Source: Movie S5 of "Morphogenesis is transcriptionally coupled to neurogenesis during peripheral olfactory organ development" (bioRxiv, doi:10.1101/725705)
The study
The authors film the forming olfactory organ in living zebrafish embryos and follow single early olfactory neurons (EON) and their progenitors, to test what the transcription factor Neurog1, the chemokine receptor Cxcr4b and its ligand Cxcl12a do in its shaping.

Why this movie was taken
It shows single-cell tracking in a cxcr4b t26035 mutant embryo. Green is GFP from Tg(-8.4neurog1:gfp), used to label EON. Nuclei were tracked with H2B-RFP, not evident in the two frames seen. Three successive parts: the acquisition, tracking of a pair of anterior EON, and a still of their tracks. White balls appear to mark the tracked cells; track colour is blue for the early phase (12-18 hpf), grey for the late phase (18-27 hpf). Confocal stacks every 7 min, 12 to 27 hpf; the printed clock runs from 0 to about 14 h 50 min and probably restarts between parts. Scale bar 40 µm. Orientation is not stated.

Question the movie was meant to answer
How do anterior EON move during olfactory cup formation in an embryo lacking Cxcr4b function?

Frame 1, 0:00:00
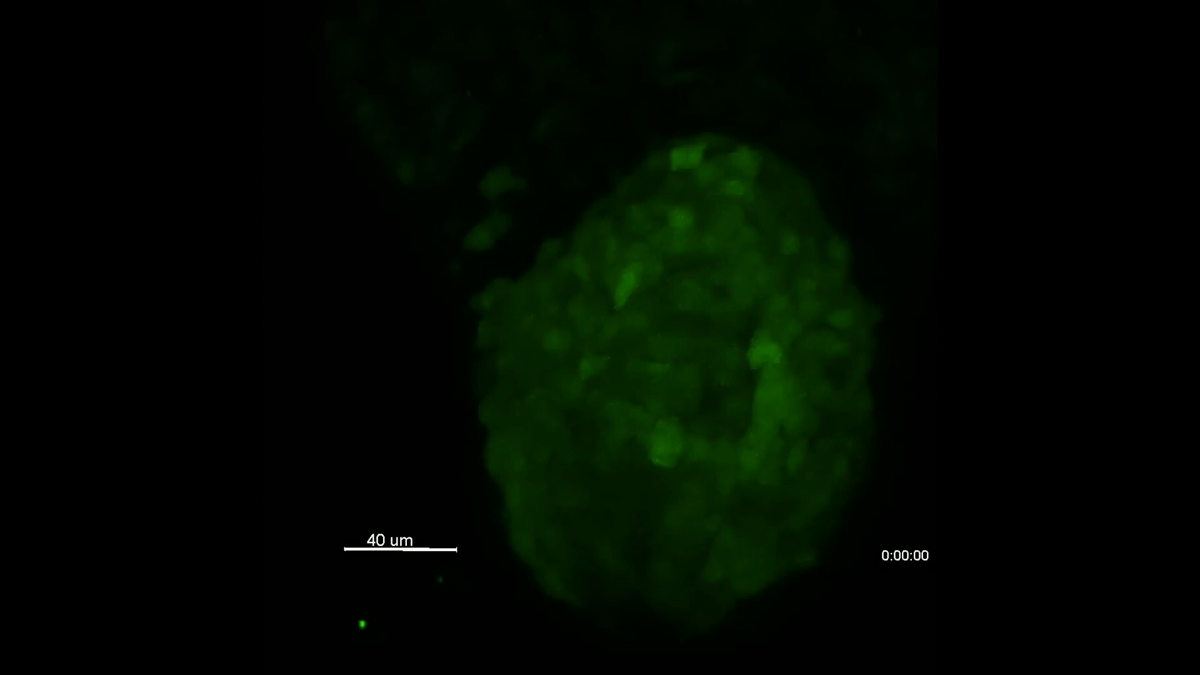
Early olfactory neurons (EON) are the first neurons of the zebrafish nose, arising in the preplacodal ectoderm that borders the anterior neural plate. In other work on normal embryos, cells from along this border converge into a compact placode beside the forebrain, which then becomes a cup. Neurog1 drives their neurogenesis, and they carry Cxcr4b, a G-protein-coupled receptor that reads Cxcl12a secreted by neighbouring tissue and can bias which way a cell moves. This embryo lacks working Cxcr4b, so the movie asks what anterior EON do without that cue: they might stall, wander or still converge by other means, such as adhesion, pushing by neighbours or bulk tissue movement.

At the start, about 12 hpf, neurogenesis seems to be only beginning. The neurog1 reporter is weak across a rounded mass of tissue, probably part of the head, and stronger in a few scattered cells and an elongated strip of cells on one flank. Nothing yet resembles a compact cluster or cup. The strip may be the forming EON territory, but the reporter also labels other neurog1-expressing neurons, and GFP accumulates after the promoter switches on, so dim cells may already be committed. One frame cannot show movement; the defect, if any, must emerge from the tracks.

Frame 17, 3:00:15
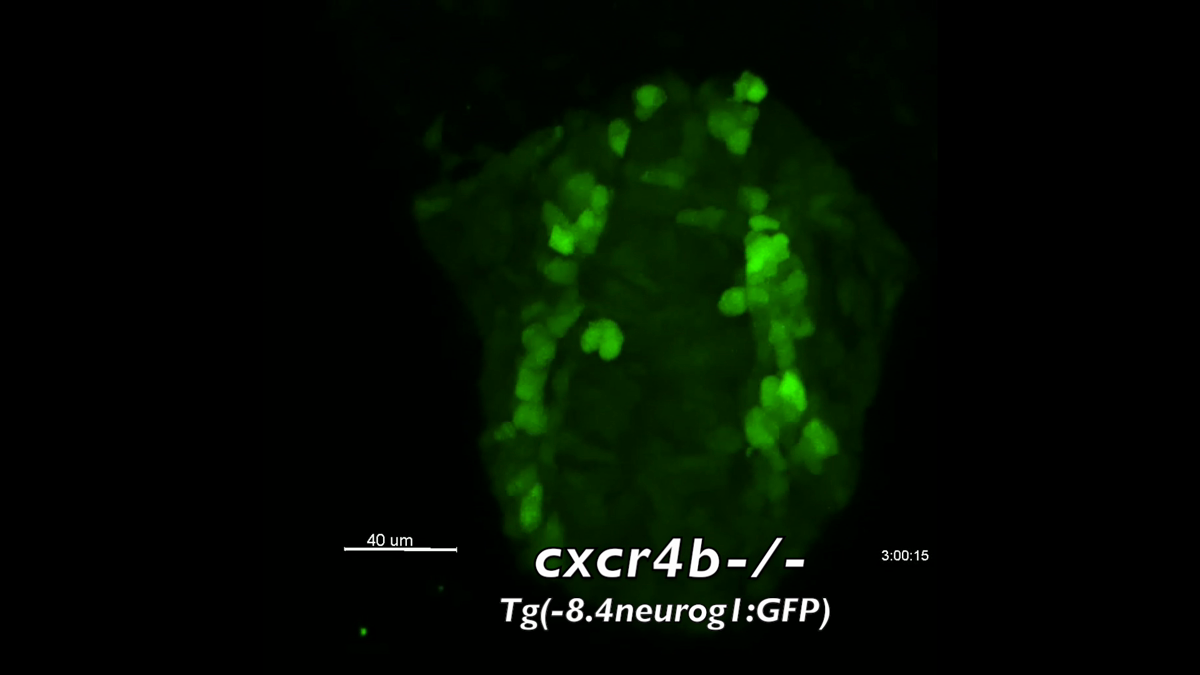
Neurogenesis is now under way on both sides of the head. By about 15 hpf, many cells have accumulated neurog1-driven GFP, forming two long bands along a dim central domain, probably the anterior neural tissue, with clumps near one end. The earlier strip was therefore half of a paired territory; its partner brightened later. The bands probably contain EON, though other neurog1-positive neurons may contribute. Switching on this programme evidently does not need Cxcr4b.

The cells are not stalled. Between about 2:04 and 2:26, a lone cell over the central domain shifts roughly 15-20 µm sideways, then lies against the edge of the nearer band. A small central group gathers, advances with the tissue and shifts toward the other band. Such sideways moves suggest active migration or adhesion, but because these cells start within the central domain they could be early neurons of the brain settling at its outer edge rather than EON. The whole head also shifts, so bulk movement contributes to the lengthwise displacement. Each band remains drawn out and clumpy, so compaction has yet to occur; whether its absence reflects the mutation or simply the stage is unclear.

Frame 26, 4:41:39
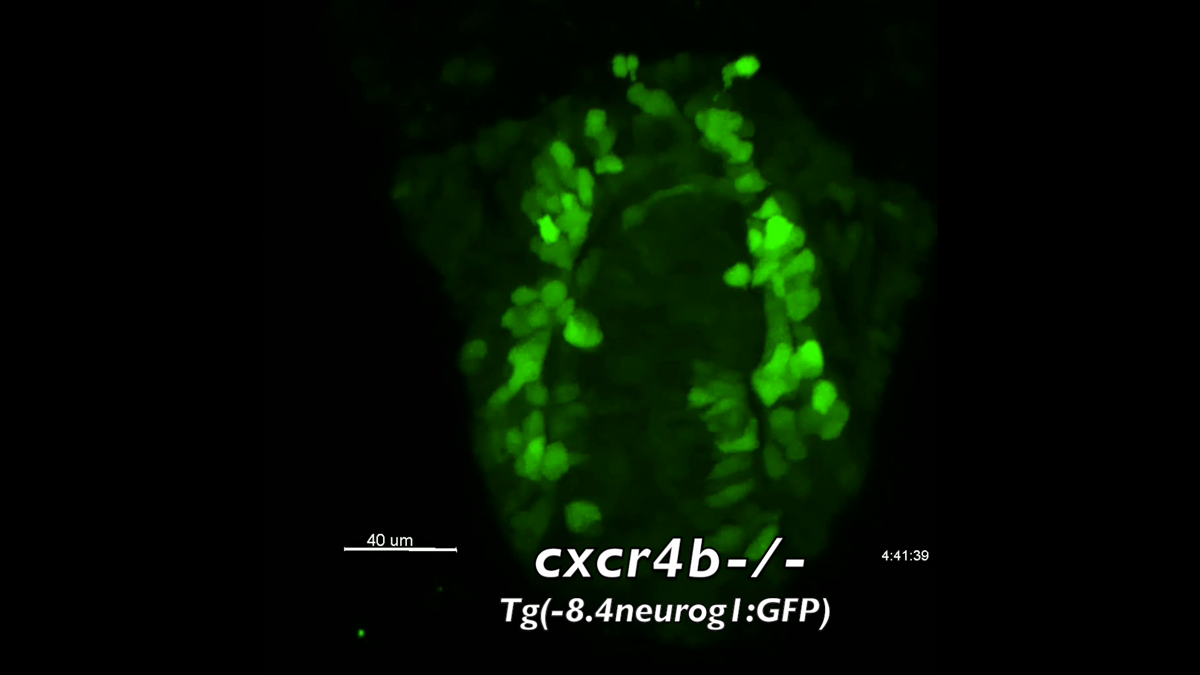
The olfactory neuron territories keep recruiting cells without working Cxcr4b. An elongated cell near the front travels nearly 20 µm sideways to the looser of the two bands, on the opposite side from the lone cell noted earlier. Because it crosses ground that its neighbours do not, it probably crawls or is drawn in by adhesion, showing that some lateral movement survives without this receptor. The lone cell and the small central group do not merge with the bands: they settle just inside the edge of the central domain, where the lone cell tapers toward the midline and a thin dark gap comes to separate it from the band. They are therefore more likely early brain neurons than EON.

The bands also crowd as more cells accumulate GFP. In the band beside the lone cell, rear clumps move forward by about 10 µm while the foremost clump barely shifts, so slight compaction has begun, though tissue flow could contribute.

From about 3:11 one cell inside the central domain switches on the reporter, joined by several more by about 4:07. Their transverse elongation and the dark gap separating them from the band suggest neuroepithelial cells beginning brain neurogenesis rather than EON. Another cell stretches into a thin arc along the domain's front rim; its identity is unclear.

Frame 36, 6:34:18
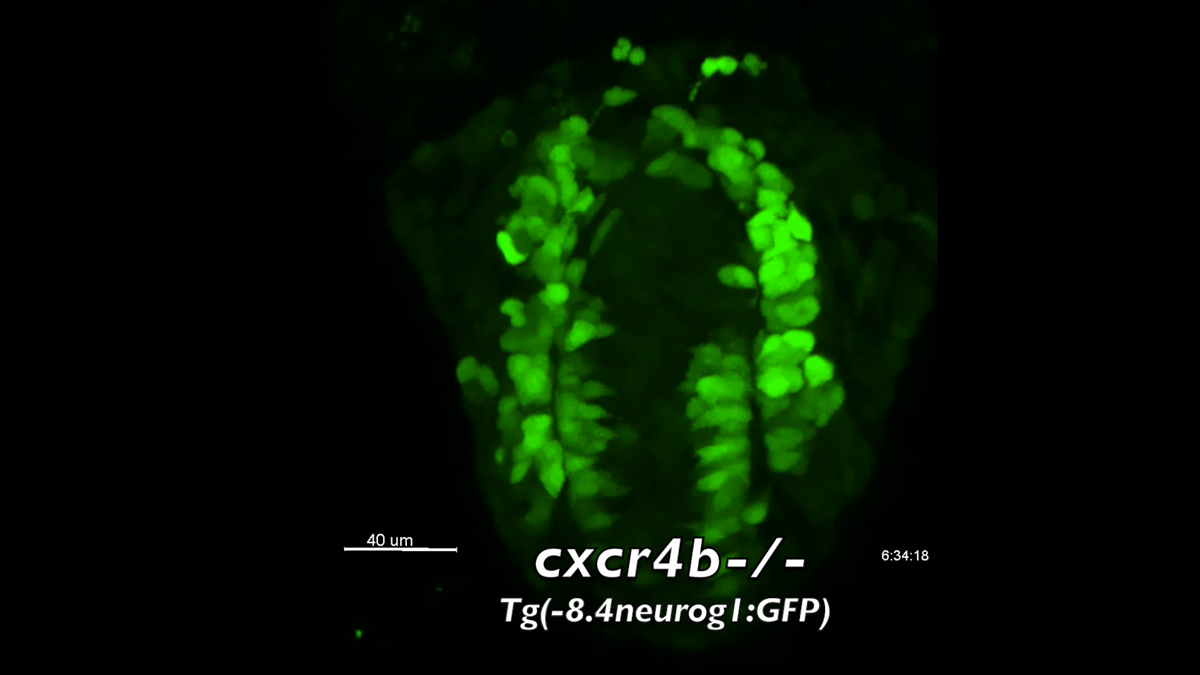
The olfactory territory without working Cxcr4b is closing its gaps, so convergence continues, though unevenly. In the band that was compacting earlier, the foremost clump shifts rearward by almost 10 µm while the rear clump holds or edges forward, and newly bright cells help fill the breaks. These differing motions cannot be simple drift of the head. The other band gathers its front stragglers but stays looser, and one very bright cell moves over 10 µm outward, so not every cell heads inward. Both bands still stretch about 130 µm and curve around the front of the brain. In the same study's control film the bands at this hour are nearer 100 µm and hug the sides of the brain, so assembly appears to lag here, though these are single embryos viewed at slightly different tilts.

Brain neurogenesis becomes paired, as transversely elongated cells, tapering toward the midline, brighten on both sides behind a dark boundary with the bands. The two bright cells lying just inside that boundary, the lone cell and one from the central group, also taper toward the midline, as neural tube cells would.

By about 18.6 hpf, neither band is a cup.

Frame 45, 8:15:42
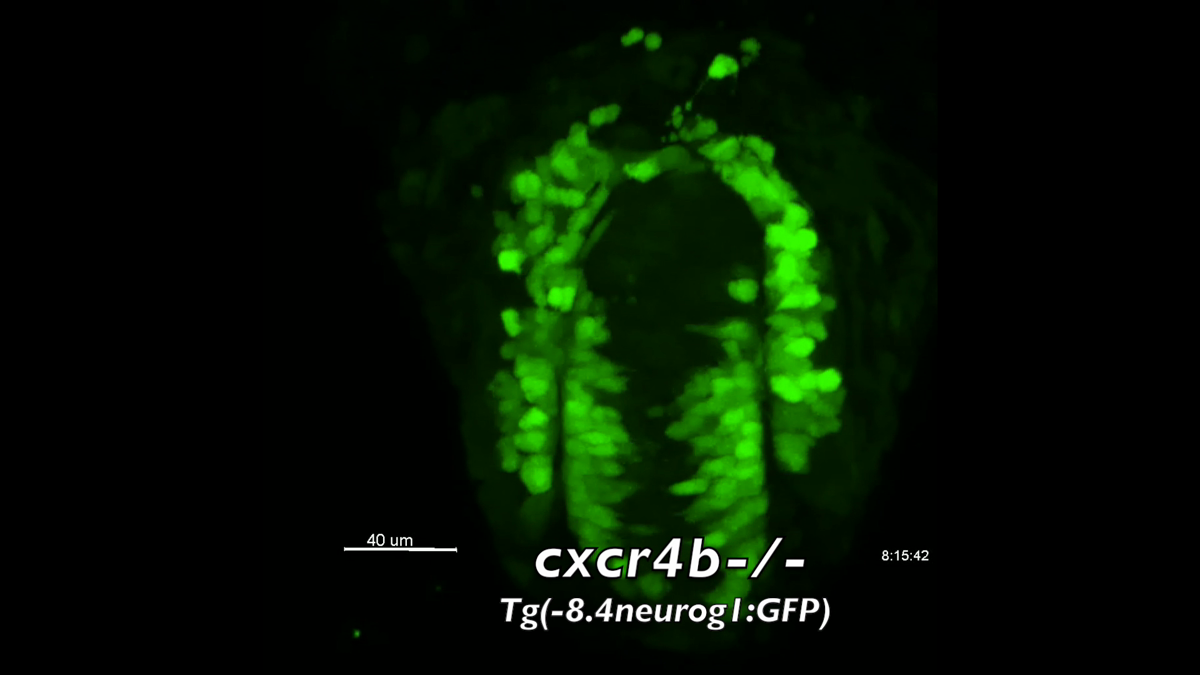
The olfactory territories keep consolidating without Cxcr4b. The more compact band draws its front end rearward while its rear tip holds, so it shortens and thickens. The looser band takes in two stragglers: an outlying cell beside its rear half moves inward about 10 µm, and one ahead of its front slides back against it. The very bright cell that moved outward goes no further out. Adhesion or residual crawling probably pulls cells in, although the compact band also shifts about 5 µm outward along with the dark boundary, as if pushed by the widening neural tube.

Neural neurogenesis advances fastest. On both sides, reporter-positive cells extend farther toward the midline, and the front-most on one side sends a thin process that way, as expected of neuroepithelial cells or young neurons. Two cells at the front rim now nearly bridge the bands; their identity remains unclear. Fragments near the fronts may mark dying cells.

By about 20.3 hpf, no cup is evident.

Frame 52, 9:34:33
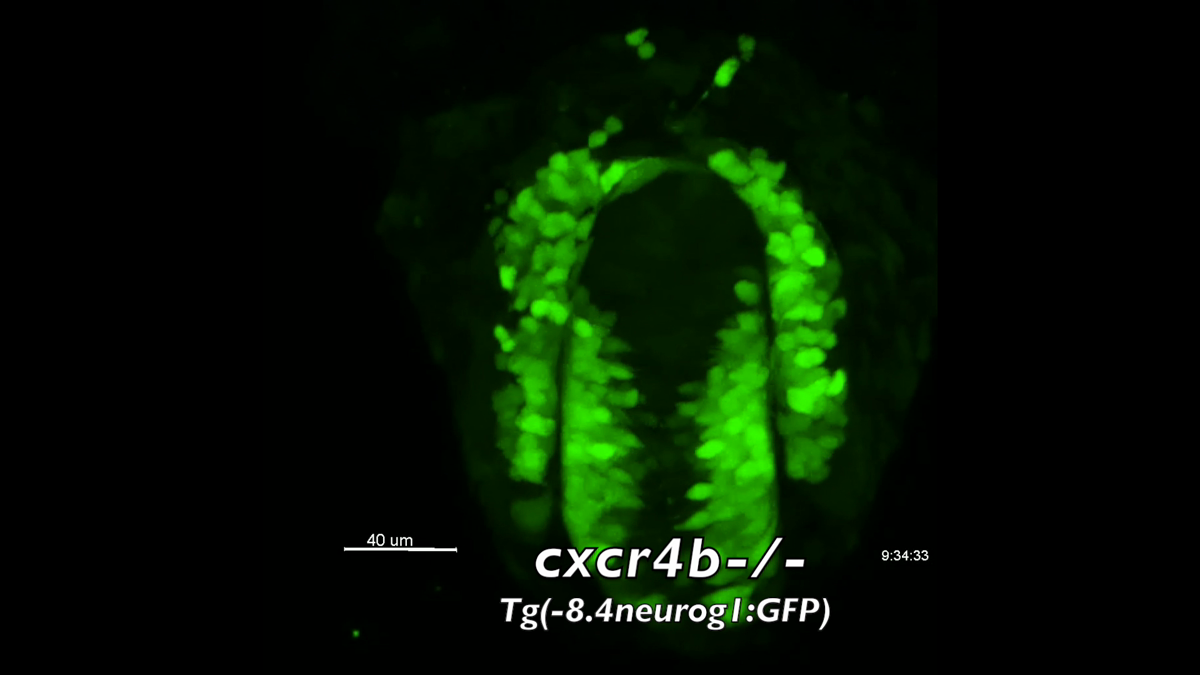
By about 21.6 hpf, the olfactory territories are still drawing cells in without Cxcr4b. The looser band now consolidates most: its front cells move rearward by roughly 5-8 µm while its rear edge advances about 4 µm, a convergence that drift alone cannot explain. The brighter rim cell slides about 10 µm sideways into this band and its dimmer partner follows, stretched along the rim. They are therefore probably olfactory recruits, crawling or pulled by contacts with neighbours. In the compact band, front cells move rearward more than those behind, so shortening continues, but slowly, and the band shifts outward with the neural tube boundary.

In the neural tube, the front-most cell withdraws its thin midline process by about 9:00 and its body settles laterally. This fits a newborn neuron releasing its apical attachment, though the process may have been exploratory. Fragments near the front scatter and largely disappear, consistent with clearance of a dying cell. No cup is evident.

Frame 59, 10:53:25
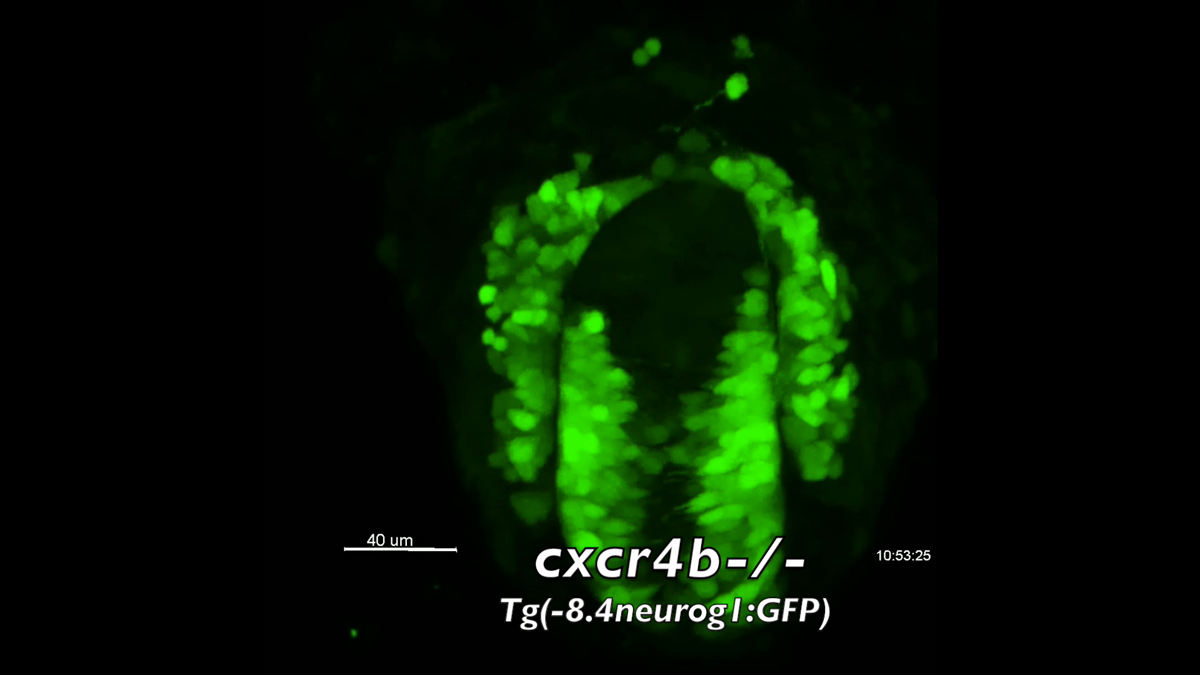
By about 22.9 hpf, the looser olfactory band is still drawing cells in without Cxcr4b. The brighter rim cell goes about 10 µm deeper into it, changing from a spindle to a plumper body after about 10:08, while its partner still stretches along the rim. A small pair ahead of the front joins the band by 10:30, though it could include dying-cell fragments. The band's front retracts about 8 µm while its rear edge stays put, so shortening is real, although the central domain's front rim also retreats several micrometres.

The central neural domain widens, and the bands shift outward with it, probably partly pushed. Pushing alone does not easily explain the compact band's bright cell, which moves nearly 10 µm rearward and outward and elongates, probably by crawling. That band's overall length barely changes.

In the neural tube, a front cell brightens, then rounds up by 10:53, possibly releasing its midline attachment or preparing to divide. Two faint cells appear between the band fronts, their identity unclear. No cup is evident.

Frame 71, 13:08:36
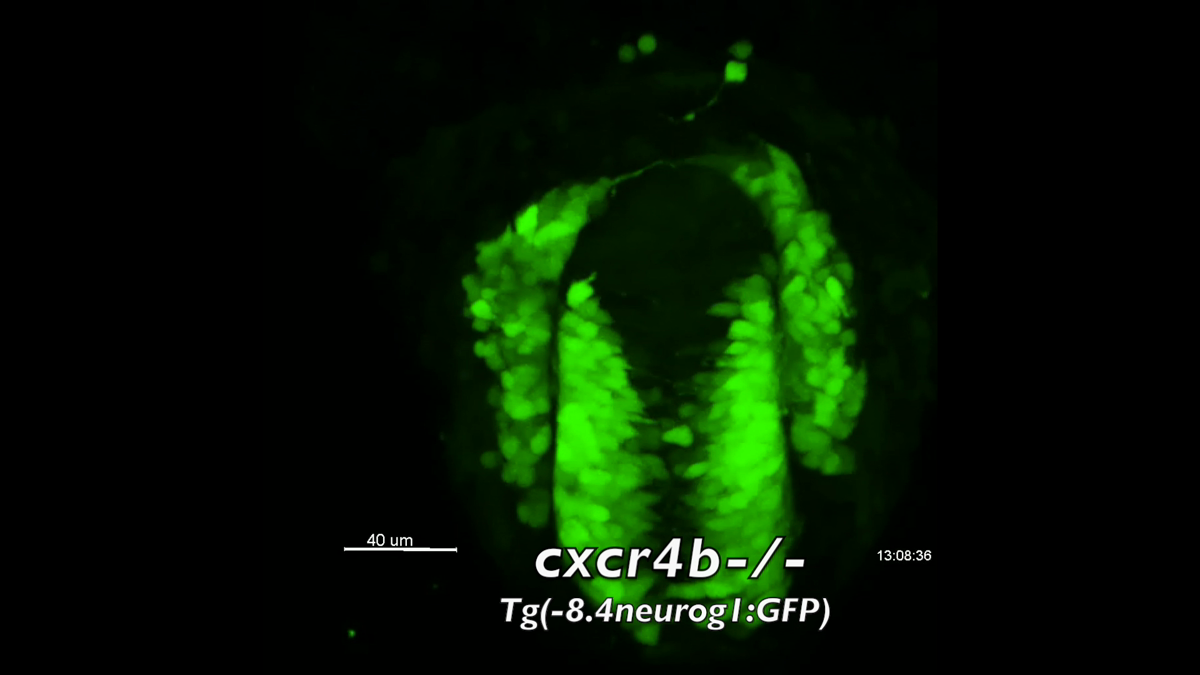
By about 25.1 hpf, the olfactory territories without Cxcr4b have absorbed most front stragglers. The two faint cells between the bands appear to part: one abuts the looser band by 12:01, while the other stretches beside the compact band, suggesting both were late recruits. The looser band's stretched rim cell withdraws from the midline, and a bright cell near its front moves roughly 10 µm rearward. The compact band's length barely changes.

A neuron on the compact side probably sends an axon along the front rim of the brain. A thin process with a blunt, bright tip appears beside the compact band's front at about 12:01, is at the midline by 12:23, and reaches the looser band by 12:46, so the tip advances some 30 µm in 45 minutes with a fine strand trailing behind it. Its end then curves along the brain side of the looser band. A leading tip that crosses the gap fits a growth cone better than a tether drawn out by separating cells. The same study's control film shows similar rim processes from both sides from about 11:30, so the process is not in itself a sign of the mutation.

In the neural tube, the front cell that had rounded up does not visibly divide. It moves about 10 µm forward and, by 12:23, extends a short process that bends and appears to fork, fitting a differentiating neuron. A midline cell brightens, perhaps a progenitor. No cup is evident.

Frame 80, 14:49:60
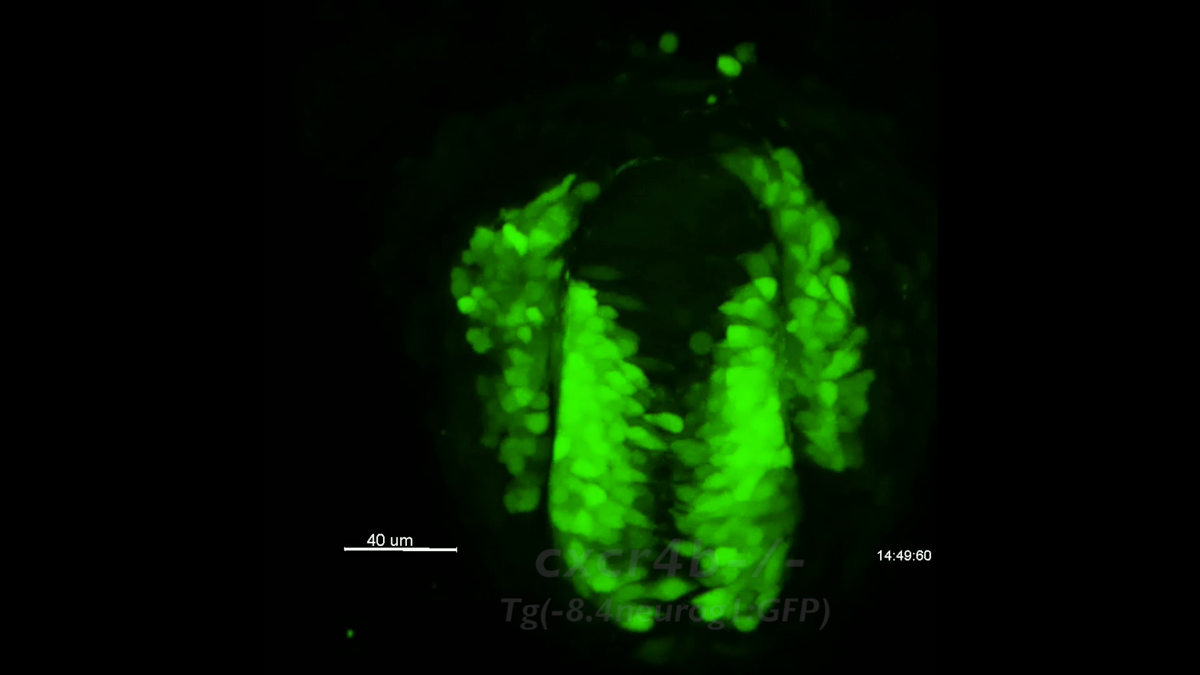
By about 26.8 hpf, the olfactory territories without Cxcr4b are rounding up at their fronts more than shortening. The looser band's front draws about 8 µm away from the midline, and its bright cell moves rearward and outward, thickening the front half while the rear stays narrow and barely advances. Beside the compact band, the stretched late recruit pulls in, probably by adhesion or crawling, though that band's ends scarcely move. The process along the front rim dims but persists: it keeps reaching the looser band as a faint arc until at least 14:38, while the part between the midline and the compact band fades. That fits an axon lying on the brain surface whose trailing part has thinned or left the imaged depth. In the same study's control film such rim processes also persist and thicken. No cup is evident.

In the neural tube, the forked process disappears, so it was transient. The midline cell rounds by 13:31, then from about 14:38 elongates with a tail toward one wall, as a neuroepithelial cell leaving the apical surface would; no division is clear. From about 14:16, faint transverse cells appear farther forward, suggesting neurogenesis is spreading there. Ahead of the bands, another cell's neurite breaks up, through retraction or degeneration.

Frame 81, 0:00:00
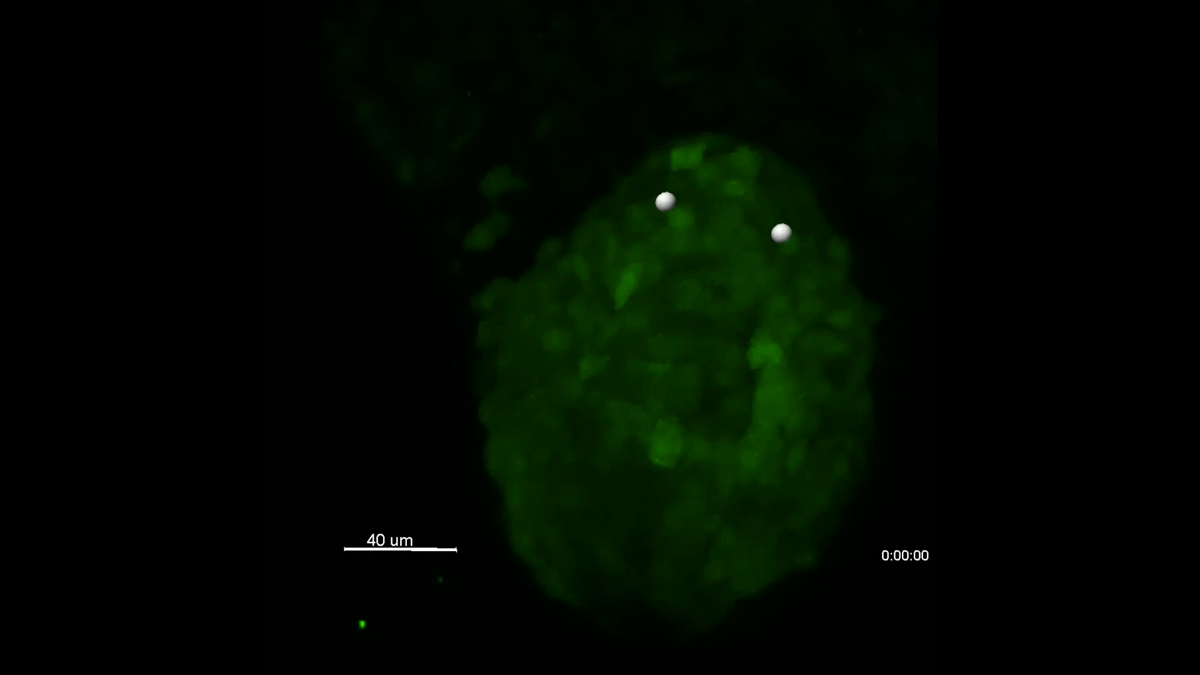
The embryo has not lost its neurons: the sequence returns to about 12 hpf, when neurog1-driven GFP is weak and neither olfactory band has formed. Two cells selected as anterior EON are now marked, about 40 µm apart, near the front of the future head and probably destined for opposite olfactory organs.

Both lie where the reporter is dim, and neither stands out from its neighbours by GFP. They were probably chosen by their later fate and followed through their nuclei, so these cells may be progenitors, or committed cells that have not yet accumulated GFP. Both also sit ahead of the brighter flank strip, so reading that strip alone as the early EON territory was too narrow.

To join a compact organ, such front cells would have to move rearward, outward or both. Their paths, compared with neighbouring tissue, can test whether they still do so without Cxcr4b; no tracked movement is visible yet.

